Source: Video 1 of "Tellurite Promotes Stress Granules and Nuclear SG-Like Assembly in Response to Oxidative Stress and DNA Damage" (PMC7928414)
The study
The authors expose human osteosarcoma U2OS cells to potassium tellurite, a toxic tellurium compound, and examine cell viability, protein synthesis, stress granule markers, oxidative stress and DNA damage.

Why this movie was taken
To follow the stress granule marker G3BP-1 over time in living cells during treatment, to complement fixed-cell staining. The cells stably express GFP-G3BP-1 (green, the only channel; there is no separate nuclear stain) and are treated with 1 mM tellurite, a higher dose than in most of the fixed-cell experiments. Single panel, confocal, 63X objective. The paper describes 12 z-planes of 1 µm every 2 min; it is not stated whether each frame here is a projection or a single plane. The printed clock runs from 00:00:00 to 00:02:20, read as days:hours:minutes, so 140 min in 71 frames. No untreated control is shown, and the exact moment of tellurite addition relative to time zero is not stated. Scale bar 20 µm.

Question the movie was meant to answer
Does the distribution of GFP-G3BP-1 change during tellurite treatment, and if so when, where in the cell, and how does it behave over time?

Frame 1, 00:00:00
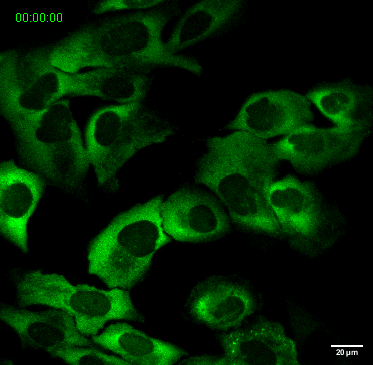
These U2OS osteosarcoma cells carry GFP-tagged G3BP-1, an RNA-binding protein that normally stays dispersed in the cytosol while ribosomes translate mRNA. From other work, when stress stalls translation initiation, often through eIF2α phosphorylation, polysomes run off and the exposed mRNA binds G3BP-1. The protein's multivalent contacts then condense it with RNA and 40S subunits into stress granules, which dissolve once translation resumes. The experiment asks whether tellurite, a thiol-reactive oxidant, pushes cells through that switch.

For now nearly all the cells hold G3BP-1 in the dispersed state: the marker fills the cytoplasm smoothly, thins toward the flat margins and is largely excluded from the nuclei, which stand out as dark ovals. Brightness differs from cell to cell, probably reflecting transgene expression and cell thickness; this could matter, because in other studies high G3BP-1 levels alone can nucleate granules.

One cell at the field's edge, beside a rounded neighbour, already holds many small cytoplasmic puncta, and a few others show faint specks. That cell may be an early responder, if tellurite was added before time zero, or may have been stressed beforehand; without an untreated control, the frame cannot decide. The population as a whole has not yet assembled granules.

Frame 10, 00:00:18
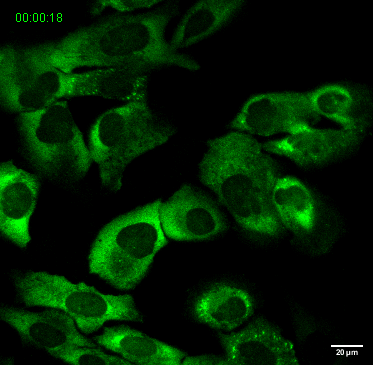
Stress granule assembly is starting cell by cell rather than across the population. The rounded cell beside the early responder condenses G3BP-1 into bright puncta around its nucleus within about 4 min. By 18 min its puncta, and the neighbour's, look softer, which could mean partial dissolution or a slight focus shift. A dim, elongated cell stays nearly smooth until about 12 min, then fills with discrete puncta at both ends of its nucleus by 16-18 min. Such a rapid switch fits a threshold: once enough mRNA is freed from ribosomes, G3BP-1-RNA contacts probably percolate into condensates.

Specks are also emerging in the cluster across the gap, while most cells remain diffuse. Several of the brightest cells still lack clear granules and this late responder is dim, so G3BP-1 abundance alone does not set the order. Differences in tellurite uptake, antioxidant capacity or translational state may. Small G3BP-1-free spots in some cells could be vacuoles or swollen organelles.

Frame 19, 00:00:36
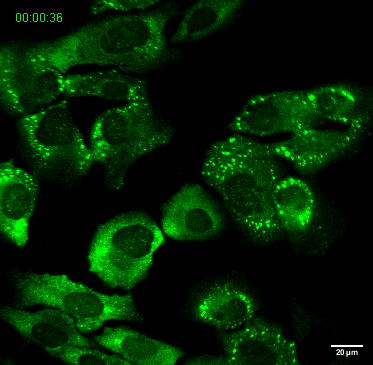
Stress granule assembly has now spread through most of the upper and right-hand cells, still on each cell's own schedule. The large flat cell shows the sequence best: G3BP-1 is almost smooth at 18 min, forms many fine puncta by 20 and distinct granules by 24, then larger ones by 36 at roughly the same number. Early nucleation followed by growth, from recruitment of more G3BP-1 or ripening, fits this better than wholesale fusion. The cytosol between granules dims, fitting recruitment of existing G3BP-1 as polysomes release mRNA. Cells in the upper-left cluster follow mainly from 28 min, with granules in the cytoplasm around the nuclei.

Fine specks also appear across several nuclei, including those of the left-edge cell and the brighter cell of the touching pair. They could be intranuclear or lie in thin cytoplasm above or below, which cannot be told without knowing whether this is a single plane.

The bright pair and the lower-left group keep mostly diffuse cytoplasm, again arguing against expression level as the sole trigger. The pair's contact largely breaks between 34 and 36 min as the brighter cell's edge retracts, so shape change can precede obvious granules; contractility or adhesion loss could cause it. Tiny G3BP-1-free pits are just visible beside that cell's nucleus at the same time.

The rounded cell's puncta are now sharper, making its earlier softening unlikely to have been the start of lasting dissolution.

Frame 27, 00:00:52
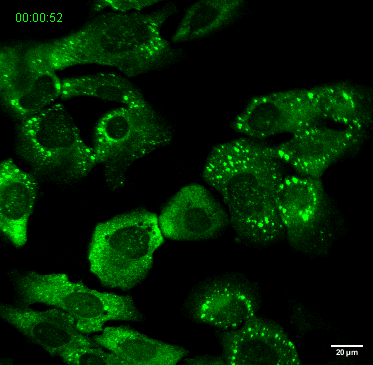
Stress granules are now mainly growing inside cells that have already responded. In the right-hand and upper-left cells G3BP-1 bodies brighten and enlarge, while their number changes little; in the broad uppermost cell new granules are still being added. Continued recruitment and ripening probably drive this, with some fusion of neighbours, helped in other systems by microtubule transport. Their persistence suggests translation has not recovered.

The bright pair and lower-left group still keep cytoplasmic G3BP-1 largely diffuse, yet the pair is not unaffected. The pits beside the brighter cell's nucleus become round G3BP-1-free spots by about 46 min and enlarge, with smaller ones in its partner from about 46-50. They are probably vacuoles or swollen organelles: in other human cells a thiol-reactive compound dilates the ER into vacuoles and can also induce G3BP1 granules (PMC12426919). Specks over the brighter cell's nucleus have multiplied to around ten, so this cell is condensing some G3BP-1 in or over the nucleus while its cytoplasm stays smooth. The pair are closely apposed again, so their earlier separation was not progressive detachment.

In one granule-bearing upper-left cell the nucleus begins to contract at about 46 min and has lost roughly a third of its area by 52, from about 210 to 140 µm², rounding inside a bright perinuclear rim. Nuclear shrinkage through water loss would explain this, though local rounding of the cell could contribute.

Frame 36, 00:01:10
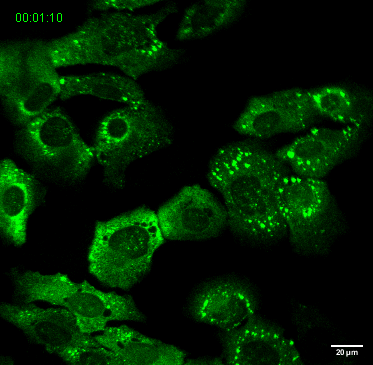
Individual cells are passing from granule growth into what looks like injury. The nuclear contraction first seen in one cell, now down to about half its area, recurs in others at different times. The left-edge cell's nucleus shrinks from about 54 min, from roughly 300 to 185 µm² by 70, and the adjacent flat cell's from about 60 min, from roughly 410 to 285. In the right-hand cluster one nucleus stands out inside a bright G3BP-1 rim by 64-68. Neighbours keep sharp granules and the cells shrink in sequence, so a field-wide focus shift is unlikely, though local rounding could still move a nucleus through the optical section. The specks over the left-edge and adjacent flat nuclei mostly vanish as these contract.

Granule fate is splitting. In several shrinking cells granules blur into diffuse perinuclear G3BP-1, and one right-hand cell loses most of its granules. That may be partial disassembly as the cells fail, and need not mean translation has recovered. Across the right-hand and lower cells the share of G3BP-1 in granules mostly stops rising by about 60-66 min. The large flat cell retains prominent granules. Meanwhile a spindle-shaped cell beside the uppermost one, smooth until now, starts forming granules from about 60 min, so recruitment of new cells is not over.

The bright pair's G3BP-1-free spots enlarge, and similar ones appear in the lower-left group and beside the first shrunken nucleus. Vacuole-like injury thus occurs with or without obvious granules, probably reflecting organelle swelling.

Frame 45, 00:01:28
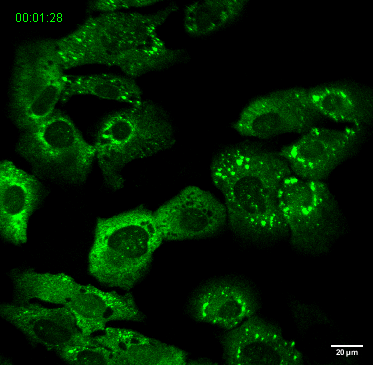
Injury is now spreading alongside the granules, and vacuole-like swelling is its clearest sign. The dimmer cell of the bright pair fills with small round G3BP-1-free spots, mostly between 84 and 88 min, while its partner's older spots lose their round outlines by 88 min. Spots beside the first shrunken nucleus enlarge from about 76 min and squeeze G3BP-1 into bright wedges between them. The dim elongated cell, an earlier granule former, also begins to open clear spaces between its granules. Swollen ER, endosomes or mitochondria could all exclude the marker this way; the movie cannot tell which.

Granule fate keeps diverging. The large flat cell and its neighbour hold a similar share of G3BP-1 in granules, and rows of beads in the neighbour merge into bulkier clumps. The uppermost and spindle-shaped cells are still adding granules. By contrast the field-edge cell below the rounded one starts to lose them, a right-hand cell becomes nearly diffuse, and the cell beside the first shrunken nucleus trades distinct puncta for a hazy perinuclear rim. With vacuoles nearby and a cell at the left margin pulling in its edge, failing condensates seem likelier than healthy recovery, though translation is not measured.

By about 78 min the rounded lower cell's nucleus is again a clear dark oval, and the large flat cell's nucleus becomes sharply outlined with bright specks within its profile. Such specks also peak, at nearly twenty, in the brighter cell of the pair, so some G3BP-1 may be condensing inside nuclei.

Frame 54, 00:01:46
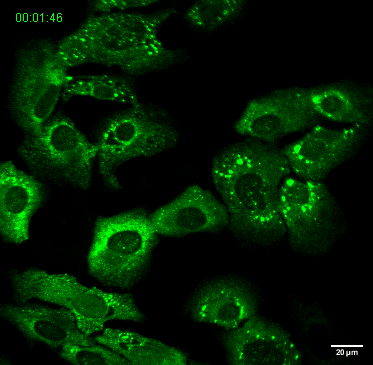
Vacuole-like swelling reverses in some cells and advances in others, while granules begin a slow, partial loss in much of the field. In the bright pair, the G3BP-1-free spots shrink and vanish: the dimmer cell's thin out by about 96-100 min, and its partner's last ones disappear by 104. Their compartments probably lost water or fused; moving out of the optical section is possible, but a field-wide focus shift is unlikely because the cell with the first shrunken nucleus keeps large clear spaces and the dim elongated cell's spaces widen while that cell shrinks.

This need not be recovery. The brighter cell's nuclear profile contracts mostly between 88 and 100 min, from about 370 to 250 µm², and its partner's nucleus becomes a sharper dark oval, which could reflect water loss or rounding.

Fine G3BP-1 specks appear in the dimmer partner by 102-106 min, perhaps a late, weak granule response, and granules in the uppermost cell keep growing. Beads also sharpen around the vacuoles beside the first shrunken nucleus. The large flat cell and its neighbour retain coarse granules, but the share of G3BP-1 they hold is starting to fall, and in the field-edge cell below the rounded one it is down by about two fifths from its peak. Gradual release of G3BP-1, failing condensates, or granules leaving the section could each contribute; whether translation resumes is not reported.

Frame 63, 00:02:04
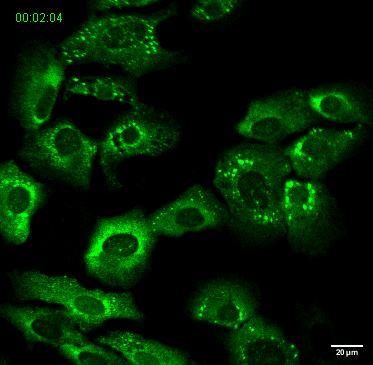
The lower-left group's elongated cell now repeats the bright pair's sequence, so vacuole loss with nuclear compaction recurs in more than one cell. Its G3BP-1-free space beside the nucleus shrinks from 108 min and is gone by 116. The nucleus becomes a sharp oval by 112, then narrows more slowly, while the cytoplasm bulging beneath it thins. The neighbour at the lower edge loses its large vacuoles but keeps a sponge of small G3BP-1-free pits. Loss of ions and water is a plausible shared cause, though cell rounding could contribute.

This sequence is not universal. The dim elongated cell of the upper-left cluster, now markedly shrunken, stays riddled with clear spaces, and the cell with the first shrunken nucleus keeps its perinuclear vacuoles until about 122 min and opens new ones in its outer lobe.

Stress granules keep diverging. The dimmer partner's fine specks persist and brighten, which supports a late granule response, and the uppermost cell's granules are near their fullest. The cell beside the large flat cell gathers its granules into a chunky ring around a compacting nucleus, probably by fusion and crowding. The upper-right cell's discrete beads merge into a smooth, still bright perinuclear cap by about 112-116 min, which could be disassembly into crowded cytoplasm or coalescence. In the rounded cell and the field-edge cell below it, granules continue to fade toward half their peak share.

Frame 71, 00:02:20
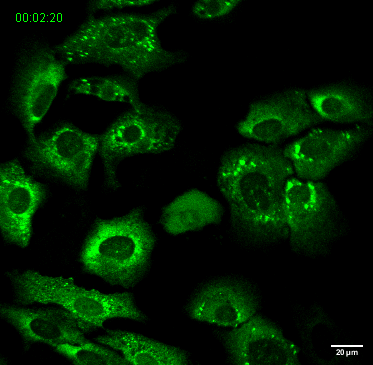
One cell now fails abruptly: the bright pair's dimmer partner loses its G3BP-1 specks between 134 and 138 min, as its nuclear profile shrinks by about a third, almost all in the last 2 min. By 140 min it has pulled away from both neighbours, and G3BP-1 fills it almost evenly, with the nucleus barely distinguishable. Loss of the nuclear permeability barrier during cell death would explain this, though rounding could put cytoplasm over the nucleus in the image. The specks' disappearance is therefore unlikely to mean translation recovered. Because the cell's total GFP signal does not fall, its plasma membrane probably has not fully ruptured.

The vacuoles beside the first shrunken nucleus also shrink, and G3BP-1 beads crowd into the space, but pits remain in that cell's outer lobe and the dim elongated cell stays vacuolated, so collapse is not universal.

Granules persist elsewhere but much reduced in many cells. The share of G3BP-1 they hold is about two thirds of its peak in the large flat cell and under half in the rounded cell and its field-edge neighbour, while the late-responding uppermost and spindle-shaped cells stay near their maximum. Over 140 min, G3BP-1 thus condensed asynchronously into cytoplasmic granules that grew, partly merged, then slowly waned in many early responders. Without a control, the movie cannot prove tellurite caused every step.

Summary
G3BP-1 stays dispersed while mRNA is being translated. From other work, stalled initiation frees mRNA, which condenses with G3BP-1 into stress granules. At 0 min nearly all cells held G3BP-1 diffuse in the cytoplasm, though one already had puncta. Between about 12 and 36 min, cell by cell, most of the upper and right-hand cells formed granules, often within minutes, and the cytosol between granules dimmed. Granules then grew at roughly constant number; the share of G3BP-1 they held levelled off at about 60-66 min in most early responders. Afterwards some merged into bulkier clumps and many slowly waned. The uppermost cell kept adding granules past 100 min, and a spindle-shaped cell began only at about 60 min. The bright pair and lower-left group kept largely diffuse cytoplasm, with only fine or late specks.

Injury overlapped with this. From 46 min nuclei shrank one cell at a time, some to about half their area, and G3BP-1-free spots, probably vacuoles, grew in cells with or without granules. In several cells these collapsed from about 96 min onward, often as nuclei compacted; in others they persisted to the end. By 140 min one cell had abruptly become uniform, probably dying.

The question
Yes, G3BP-1 redistributes from diffuse cytosol into cytoplasmic granules, often around the nucleus. The change is clear by eye between 0 and 36 min. The 70 min frame shows grown granules near their peak share in many early responders, the 106 min frame merging in some cells with loss beginning in others, and the 140 min frame granules persisting in many cells but clearly reduced in many early responders, to under half the peak share in some. Fine specks also appear within several nuclear profiles from about 30 min; they may be intranuclear or lie above or below. Timing varies by cell, and some cells barely respond.

The movie answers when, where and how clearly for these cells, but attribution to tellurite only partly: there is no untreated control, addition time is unstated, and one cell had puncta at the start. One marker cannot prove these are canonical stress granules or show whether translation stopped or recovered.

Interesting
1. Vacuole-like spaces swell, then in several cells collapse near nuclear compaction (70, 106, 140 min), while the dim elongated cell stays vacuolated. This could reflect failing ion and water control, or ER dilation from thiol damage, as a thiol-reactive compound causes in other human cells (PMC12426919). I am fairly confident of the sequence in several cells, but not of the mechanism. ER, endosome and mitochondrial markers, volume imaging and osmotic or channel blockers would test it.

2. Several of the brightest cells assemble cytoplasmic granules poorly, although excess G3BP-1 promotes them in other studies (PMC9138870). These cells may take up less tellurite, buffer oxidation better or keep translating. The pattern is visible, but there are few cells. Correlating GFP level with puromycin labelling, phospho-eIF2α and a redox sensor in single cells would test it.

3. One cell loses its specks at 134-138 min and becomes uniform, nucleus included, by 140, without losing GFP signal. Nuclear barrier failure and condensate collapse during death could explain this; I am moderately confident, because rounding could mimic nuclear entry. A nuclear-import reporter, an ATP sensor, a membrane-impermeant death dye and full z-stacks would separate these.

